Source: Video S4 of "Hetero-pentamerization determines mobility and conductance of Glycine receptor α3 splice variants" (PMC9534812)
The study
The authors express fluorescently tagged glycine receptor α3 (long variant L, short variant K) in HEK293 cells and use quantitative fluorescence microscopy and patch clamp to study the receptors' mobility, assembly and currents.

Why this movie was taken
It belongs to a set of three comparing image-masking procedures for temporal image correlation spectroscopy (whole cell, static mask, dynamic mask); this one is the static mask, calculated once from the average of all frames. A live cell is imaged at its bottom membrane by TIRF at room temperature. Grey is receptor fluorescence, probably eGFP-tagged α3L, though the variant is not stated for this file. The red overlay appears to mark pixels excluded from analysis: the region outside the cell and high-intensity receptor clusters. Single panel, 400 frames, 80 ms per frame according to the methods (about 32 s); pixel size 150 nm; scale bar probably 10 µm. No clock is printed.

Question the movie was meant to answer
How does the receptor signal in the membrane behave over time inside and outside a fixed mask, and how well does that mask separate bright clusters from the remaining signal?

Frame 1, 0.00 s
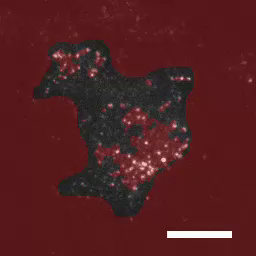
This is the adherent underside of a live HEK293 cell expressing tagged glycine receptor α3. The receptor is a pentameric, glycine-gated chloride channel, made in the ER, carried to the surface in vesicles, and then free to diffuse, cluster or be internalised. TIRF excites only roughly the lowest 100-200 nm, so the signal can include both surface receptors and vesicles or ER lying just above the membrane. In other work, the long variant's extra segment in the large intracellular loop affects clustering and trafficking; which variant this cell carries is not stated.

The receptor is already unevenly distributed. A faint, grainy signal covers most of the footprint, probably diffusing receptors plus camera noise, while bright puncta crowd one flank of the cell body and a smaller group occupies a distant lobe. Several puncta line up near another corner, perhaps along a membrane edge or a cytoskeletal track. The puncta could be surface clusters or receptor-loaded vesicles; one frame cannot separate these.

Temporal correlation will read mobility from intensity fluctuations, which slow, bright objects can dominate, hence the mask. It covers most puncta, but also the hazier membrane between them, and misses some dim spots in the lower-signal lobes. Whether those spots move remains to be seen.

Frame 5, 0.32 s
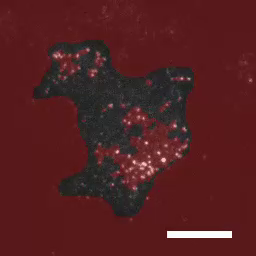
Over this third of a second the bright receptor assemblies hold still while the fainter signal between them changes. The dense flank group, the puncta in the distant lobe and the row near the corner keep their positions to within about a camera pixel (150 nm). A vesicle hauled by a motor at about 1 µm/s, a typical speed in other cells, would have shifted by roughly two pixels, so these puncta are probably anchored surface clusters, docked vesicles or vesicles confined near the membrane. Immobility alone does not distinguish these.

In the unmasked membrane, the fine grain rearranges from frame to frame. Mobile receptors crossing pixels would do this, but so would photon noise and video compression, so no diffusion can be read by eye. In the lobe near the row of puncta, a faint curved thread becomes easier to see; it could be an ER tubule or a membrane fold entering the TIRF layer, if it persists.

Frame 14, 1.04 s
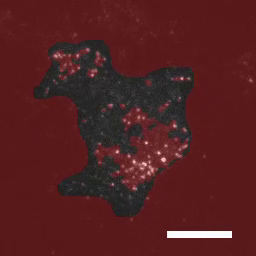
The bright receptor assemblies remain held in place for another 0.7 s: the dense flank group, the distant-lobe puncta and the corner row keep their arrangement to within about a pixel. A receptor diffusing freely at 0.1 µm²/s, plausible for a membrane protein, would typically have wandered about 0.5 µm, so these assemblies are much slower or tethered. Some dim, unmasked puncta in the lower lobe also stay put, so the mask leaves some slow receptor structures in the analysed membrane.

The reverse mismatch appears near the upper membrane edge, where a small masked patch contains no clear bright punctum. Because the mask comes from the whole-movie average, a brighter receptor structure probably occupies that site at another time.

The curved thread near the corner row has faded, so it was not a stable ER tubule or fold in the TIRF layer; noise or compression may explain it. Fluctuations in the unmasked grain still cannot be assigned to diffusion by eye.

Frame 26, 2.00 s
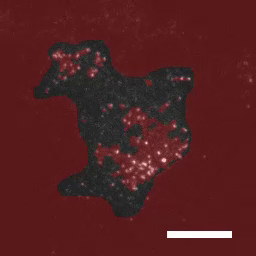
Most receptor assemblies remain tethered, but one now appears in the distant lobe and moves. Near 1 s, within about 0.2 s, a punctum becomes visible beside a fixed neighbour where nothing stood out before, and by 2 s it has shifted by about 0.2 µm. It could be a receptor-loaded vesicle coming down into the TIRF layer, a cluster sliding in the membrane, or a dark eGFP cluster switching on; its movement shows that it is not anchored like its neighbours. It does not flare and spread, so there is no sign that it fused.

The flank group, the other distant-lobe puncta and the corner row have kept their layout for two seconds. For simple diffusion that puts them at roughly 0.003 µm²/s or less, far below the 0.1 µm²/s used earlier for a freely moving receptor. Surface clusters and quietly docked vesicles both remain possible.

A few dim puncta in the lower lobe also persist in place outside the mask, so they would add a slow component to the correlation there.

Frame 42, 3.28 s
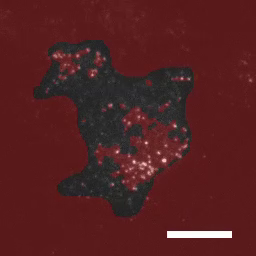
The newly visible receptor punctum in the distant lobe keeps moving while its neighbours stay tethered. Between about 2.0 and 2.4 s it jumps roughly 0.35 µm toward a fixed punctum, then pauses beside it. A jump followed by a pause fits a vesicle or cluster that is held briefly and let go, and it contrasts with the fixed neighbour, which does not move. The frames do not show whether a motor or diffusion moves it.

The flank group, the other distant-lobe puncta and the corner row keep their layout, tightening the simple-diffusion limit for them to roughly 0.002 µm²/s. A punctum at the upper end of the flank group is dimmer now, but it does not spread or leave a track, so this is not evidence of fusion or internalisation.

Dim puncta in the lower lobe are still in place outside the mask, confirming that slow receptor structures remain in the analysed membrane. A few spots beyond the cell outline also hold position; they could be receptor in neighbouring cells or fluorescent remnants on the glass.

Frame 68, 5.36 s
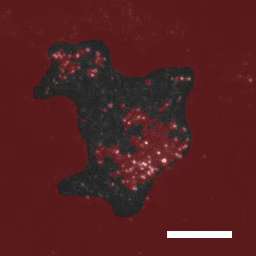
The mobile receptor punctum in the distant lobe sets off again, while the bright assemblies around it stay tethered. It leaves its pause beside the fixed neighbour after about 3.6 s, swings round it by roughly half a micrometre, and is almost touching it at 5.4 s. The route bends and reverses, so it looks more like wandering in a confined area than like transport along a straight track.

The brightest flank punctum, the other distant-lobe puncta and the corner row keep their layout. Their stability over 5.4 s lowers the simple-diffusion limit to about 0.001 µm²/s, so anchoring or confinement is increasingly likely, at the surface or in docked vesicles. The same patch of membrane therefore holds both kinds of behaviour.

The fixed mask covers the moving punctum as well as the still ones, so this movement is lost from the analysis. In the unmasked membrane, dim lower-lobe puncta persist while faint specks come and go, so that membrane still contains slow receptor structures and fluctuations that may include diffusing receptors.

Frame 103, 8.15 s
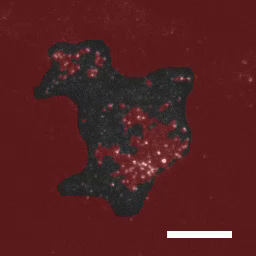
Receptor structures change in several places, although most bright assemblies stay tethered. In the distant lobe the mobile punctum merges in appearance with its fixed neighbour near 6 s, then separates on another side, about 0.9 µm from where it was at 2 s. The two are probably close together rather than fused, because they separate again.

Two changes happen outside the mask. Below the distant lobe a new punctum appears near 6.5 s and stays, and in the lower lobe a dim fixed punctum nearly doubles in brightness near 6 s. Receptor arriving at these sites would explain both, but so would a vesicle settling closer to the glass or eGFP switching on.

The small masked patch near the upper edge briefly shows a distinct punctum near 7 s within a hazy signal, so receptor may linger there at times. In the unmasked cell body, two faint specks below a small masked pair have held their places since the start; they are probably small slow clusters that the mask misses. The flank group and corner row keep their layout.

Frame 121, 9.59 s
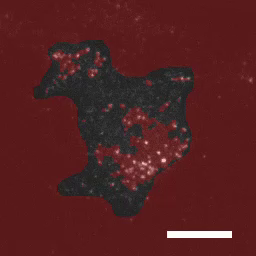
The mobile receptor punctum in the distant lobe leaves its fixed neighbour again and settles. Between about 8.2 and 8.8 s it moves roughly half a micrometre and then stays at one spot to the end of the interval. A wandering cluster caught by an anchor would do this, and so would a vesicle that docks; no flare marks a fusion.

The flank group, the other distant-lobe puncta and the corner row stay tethered. A punctum near the flank edge is dimmer than before but has not moved or spread, so its dimming does not show internalisation.

In the unmasked cell body, the faint speck below the small masked pair is weaker than at 8.2 s but still in place, and a second one a few micrometres farther down also holds its position. Both have been there since the start, which makes repeated noise unlikely; they are probably small slow receptor clusters. Together with the dim puncta in the lower lobe, they show that the fixed mask leaves slow structures in the analysed membrane.

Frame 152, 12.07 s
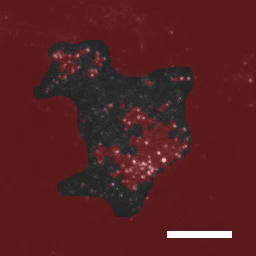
The bright receptor assemblies stay tethered for another 2.5 s, and the distant-lobe punctum that had wandered now stays where it settled. The flank group and corner row keep their layout, which over 12 s lowers the simple-diffusion limit to about 0.0005 µm²/s.

One assembly loses signal. A punctum near the flank edge falls by roughly a third around 10 s and does not recover in this interval. It neither moves nor spreads, so bleaching or a lasting shift away from the glass fits as well as receptor removal. In the corner row the outer two puncta stand out while the inner end is faint; such wavering can come from receptor exchange, eGFP blinking, slight axial motion or noise.

In the unmasked cell body, the two faint specks remain at their places, so they are slow structures rather than passing receptor. In the lower lobe an unmasked punctum brightens near 12 s at a site where a dimmer spot has sat since about 1 s, so it is a fixed cluster with a fluctuating signal.

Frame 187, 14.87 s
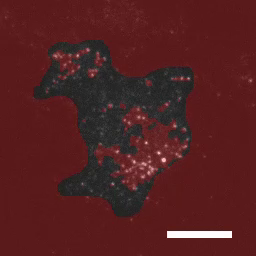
The bright receptor assemblies stay tethered for another 2.8 s. The flank group, distant-lobe puncta and corner row keep their layout, lowering the simple-diffusion limit to about 0.0004 µm²/s over 15 s.

Their brightness changes in two ways. The inner end of the corner row, faint at 12 s, is visible again at the same place, which fits receptor fluctuations, eGFP blinking or slight axial motion. A punctum on the side arm of the flank group instead continues a slow decline that began at the start, as bleaching of trapped receptors would produce.

Just beyond the upper end of the flank group, an unmasked punctum lights up near 14 s and is still there at the end. It could be a receptor cluster that has stopped there, or a vesicle near the membrane.

In the lower lobe, the punctum that flared at 12 s is dimmer but still detectable at its site, and a brighter unmasked one nearby holds its position, as do the partly masked puncta at the lobe's neck and toward its tip. Slow receptor structures still escape the fixed mask.

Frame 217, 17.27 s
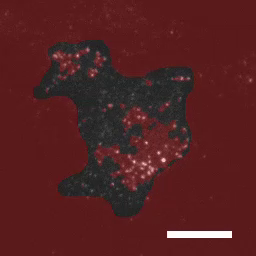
The bright receptor assemblies stay tethered for another 2.4 s. The flank group, distant-lobe puncta and corner row keep their layout, putting the simple-diffusion limit near 0.0003 µm²/s over 17 s. In the corner row, the outer punctum ends dimmer than its middle neighbour, and this wavering at fixed sites still fits eGFP blinking, slight axial motion, local receptor exchange or noise.

The unmasked punctum that lit up just beyond the upper flank group disappears by about 16.5 s, after roughly 2.5 s in place. A cluster that stops briefly and moves on, a vesicle that leaves the TIRF layer, or eGFP switching off could all do this.

The small masked patch near the upper edge holds a hazy signal in which two puncta stand out near 16 s, so receptor gathers there for short times rather than forming one stable cluster.

The lower-lobe punctum toward the tip is dimmer at the end but has not moved, and the one at the neck persists. In the cell body, the two faint fixed specks remain within a changing haze.

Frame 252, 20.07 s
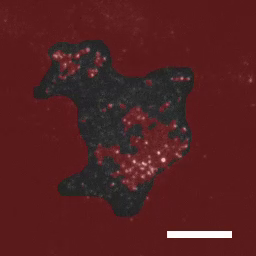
The bright receptor assemblies stay tethered for another 2.8 s. The flank group, distant-lobe puncta and corner row keep their layout. A punctum near the adjacent cell edge wavers in place, so it does not establish receptor recruitment.

What holds them is not labelled. In other work, gephyrin anchors glycine receptors through the β subunit, and adding gephyrin did not significantly slow receptors made only of α3 in COS-7 cells (PMC5589798). If this cell makes only α3, self-association or another partner is more likely at any surface clusters. Docked vesicles remain possible.

In the lower lobe, the bright unmasked punctum loses about half its signal around 17.5 s and stays dim at the same place. A lasting drop over less than a second could be eGFP bleaching, a vesicle moving deeper, or receptor removal; its position does not tell these apart. Other faint specks there fade into the grain, consistent with mobile receptor or noise, while a fainter spot beyond the neck persists outside the mask and may be slow receptor.

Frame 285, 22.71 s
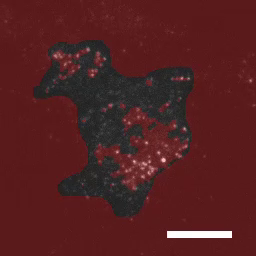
The bright receptor assemblies stay tethered for another 2.6 s. The flank group, distant-lobe puncta and corner row keep their layout, putting the simple-diffusion limit near 0.00025 µm²/s over 23 s. Because these assemblies hardly move, a fixed mask can keep covering them.

They are losing signal, though. Most bright puncta are now about a fifth dimmer than in the first seconds, while the unmasked membrane between them keeps its level. Bleaching of trapped receptors, with fresh mobile receptor replacing bleached ones elsewhere, would give this difference, but the frames do not test it. The brightest flank punctum cannot be used to judge bleaching because its display is nearly saturated.

In the lower lobe, the partly masked punctum at the neck continues a slow decline that began near 15 s. An unmasked punctum farther along sinks into the grain, while another brightens near 21 s and stays bright. Neither moves, so change at fixed sites is likelier than a cluster travelling between them. In the unmasked cell body, mobile receptor cannot be separated from noise by eye.

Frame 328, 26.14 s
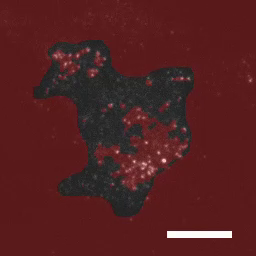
One receptor assembly in the upper inner part of the flank group comes loose. It had held nearly the same place since about 8 s, then at about 24.2 s its site dims, and within 0.3 s a weaker punctum appears about half a micrometre away. This punctum drifts on to the edge of the unmasked gap beside it and is about 0.7 µm from the old site at the end, while nothing comparable returns there. The two are probably the same structure: a cluster slipping its anchor, or a docked vesicle letting go. Its signal falls by about half, so some receptor may have dispersed or moved deeper. At the mask's border, part of its signal can enter the analysed membrane.

The other flank assemblies, the distant-lobe puncta and the corner row stay tethered, with a simple-diffusion limit near 0.0002 µm²/s over 26 s.

At the neck of the lower lobe, the partly masked punctum is no brighter than at 22.7 s, so its dimming has lasted. The punctum near the adjacent cell edge ends dimmer after wavering in place, and its loss from the surface is not established.

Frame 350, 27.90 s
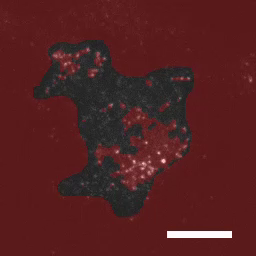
The bright receptor assemblies stay tethered for another 1.8 s. The flank group, distant-lobe puncta and corner row keep their layout, so the simple-diffusion limit for them stays near 0.0002 µm²/s. The flank site vacated at about 24 s stays almost empty, so the structure that slipped away was not simply blinking in place. In the lower flank group, several puncta look joined by a faint line at the end; overlap of closely spaced clusters or noise explains it better than clusters fusing or a vesicle travelling between them.

In the unmasked cell body, the two faint specks that had held their places since the start sink into the grain. They do not move away first, so bleaching of small clusters, receptors leaving one by one, or vesicles retreating from the glass all remain possible.

The grain left of the flank group returns during the last second, so its earlier smoothing should not be read as receptor leaving. The partly masked punctum toward the lower-lobe tip flickers at its old site, consistent with blinking or slight axial motion of a fixed structure.

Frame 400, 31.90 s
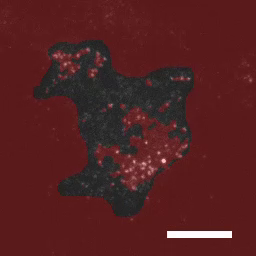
Most bright receptor assemblies stay tethered to the end, another 4 s. The flank group, distant-lobe puncta and corner row keep their layout, so the simple-diffusion limit ends near 0.0002 µm²/s. Surface clusters and docked vesicles still cannot be separated.

The assemblies end about a quarter dimmer than in the first seconds, while the unmasked membrane keeps its level. Bleaching of trapped receptors, with mobile ones renewed from outside the illuminated layer, is the simplest explanation. The punctum just above the brightest one dips near 30.5 s and partly recovers at the same place, as blinking, axial motion or receptor exchange could produce.

The faint line joining the lower flank puncta breaks up into separate spots at their old sites, which supports overlap or noise rather than fusion.

In the unmasked cell body, the haze near the left margin, present since about 20 s, persists. The small masked patch near the upper edge remains a hazy area without a stable cluster. Receptor that gathers there only briefly probably raised its average enough for the mask to include it.

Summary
Glycine receptor α3 on the underside of this HEK293 cell appears as a faint, flickering signal across most of the footprint and as bright assemblies crowding one flank and a distant lobe. Nearly all bright assemblies stay put from 0 to 31.90 s, typically shifting by less than about 30 nm, so anchoring or confinement is far more likely than a slow random walk. Two clearly move. In the distant lobe a punctum appears near 1 s, wanders over about 0.9 µm, and settles near 8.8 s. In the flank group a punctum slips from its site at about 24.2 s and drifts roughly 0.7 µm by 26.14 s. The tethered assemblies dim by about a quarter while the faint signal keeps its level, which fits bleaching of trapped receptors and renewal of mobile ones, unless display or processing contributed. Some change in place: the inner end of the corner row dims at 12.07 s and returns by 14.87 s, while the punctum at the neck of the lower lobe declines from about 15 s without recovering. I identified no flare-and-spread of vesicle fusion. Surface clusters and docked vesicles remain unseparated.

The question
The fixed mask works for the main assemblies because they hardly move, but separation is imperfect both ways. It removes about 28% of the footprint, including hazy membrane between flank puncta and a patch near the upper edge where receptor gathers only briefly (about 7, 16 and 21 s). It misses slow structures: two faint cell-body specks persist from 0 s to about 26 s, several lower-lobe puncta hold position, and a new one appears below the distant lobe near 6.5 s. The flank punctum that came loose reached the mask's edge, which an average-based mask cannot follow. Outside the mask, fluctuations are shared by the separately encoded whole-cell version of the recording, and their spatial correlation widens with delay, at about 0.1 µm²/s. That suggests mobile receptor, but video compression also smears the signal, so the value is rough. In COS-7 cells, tracked αβ receptors without gephyrin moved at a median 0.023 µm²/s (PMC5589798). The movie shows no correlation result, so the mask's effect on the paper's measured mobility cannot be judged.

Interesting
1. A tethered assembly can let go. The flank punctum held its place for some 16 s before it moved, and lost about half its signal. A slipping cluster and a vesicle leaving its dock both fit. The movement is clear; its identity is not. A pH-sensitive extracellular tag with acid quenching would tell surface clusters from vesicles.

2. The corner row keeps about four puncta in a line roughly 2.5 µm long. A cytoskeletal filament or membrane fold could hold them. The alignment is clear, but chance is possible in one cell. Actin and microtubule labelling, followed by depolymerisation, would test it.

3. Bright assemblies dim while the membrane between them does not. This may mean that receptors exchange slowly at fixed sites but quickly elsewhere. FRAP of single puncta and of open membrane would test it, and fixed cells would show the bleaching and blinking baseline.

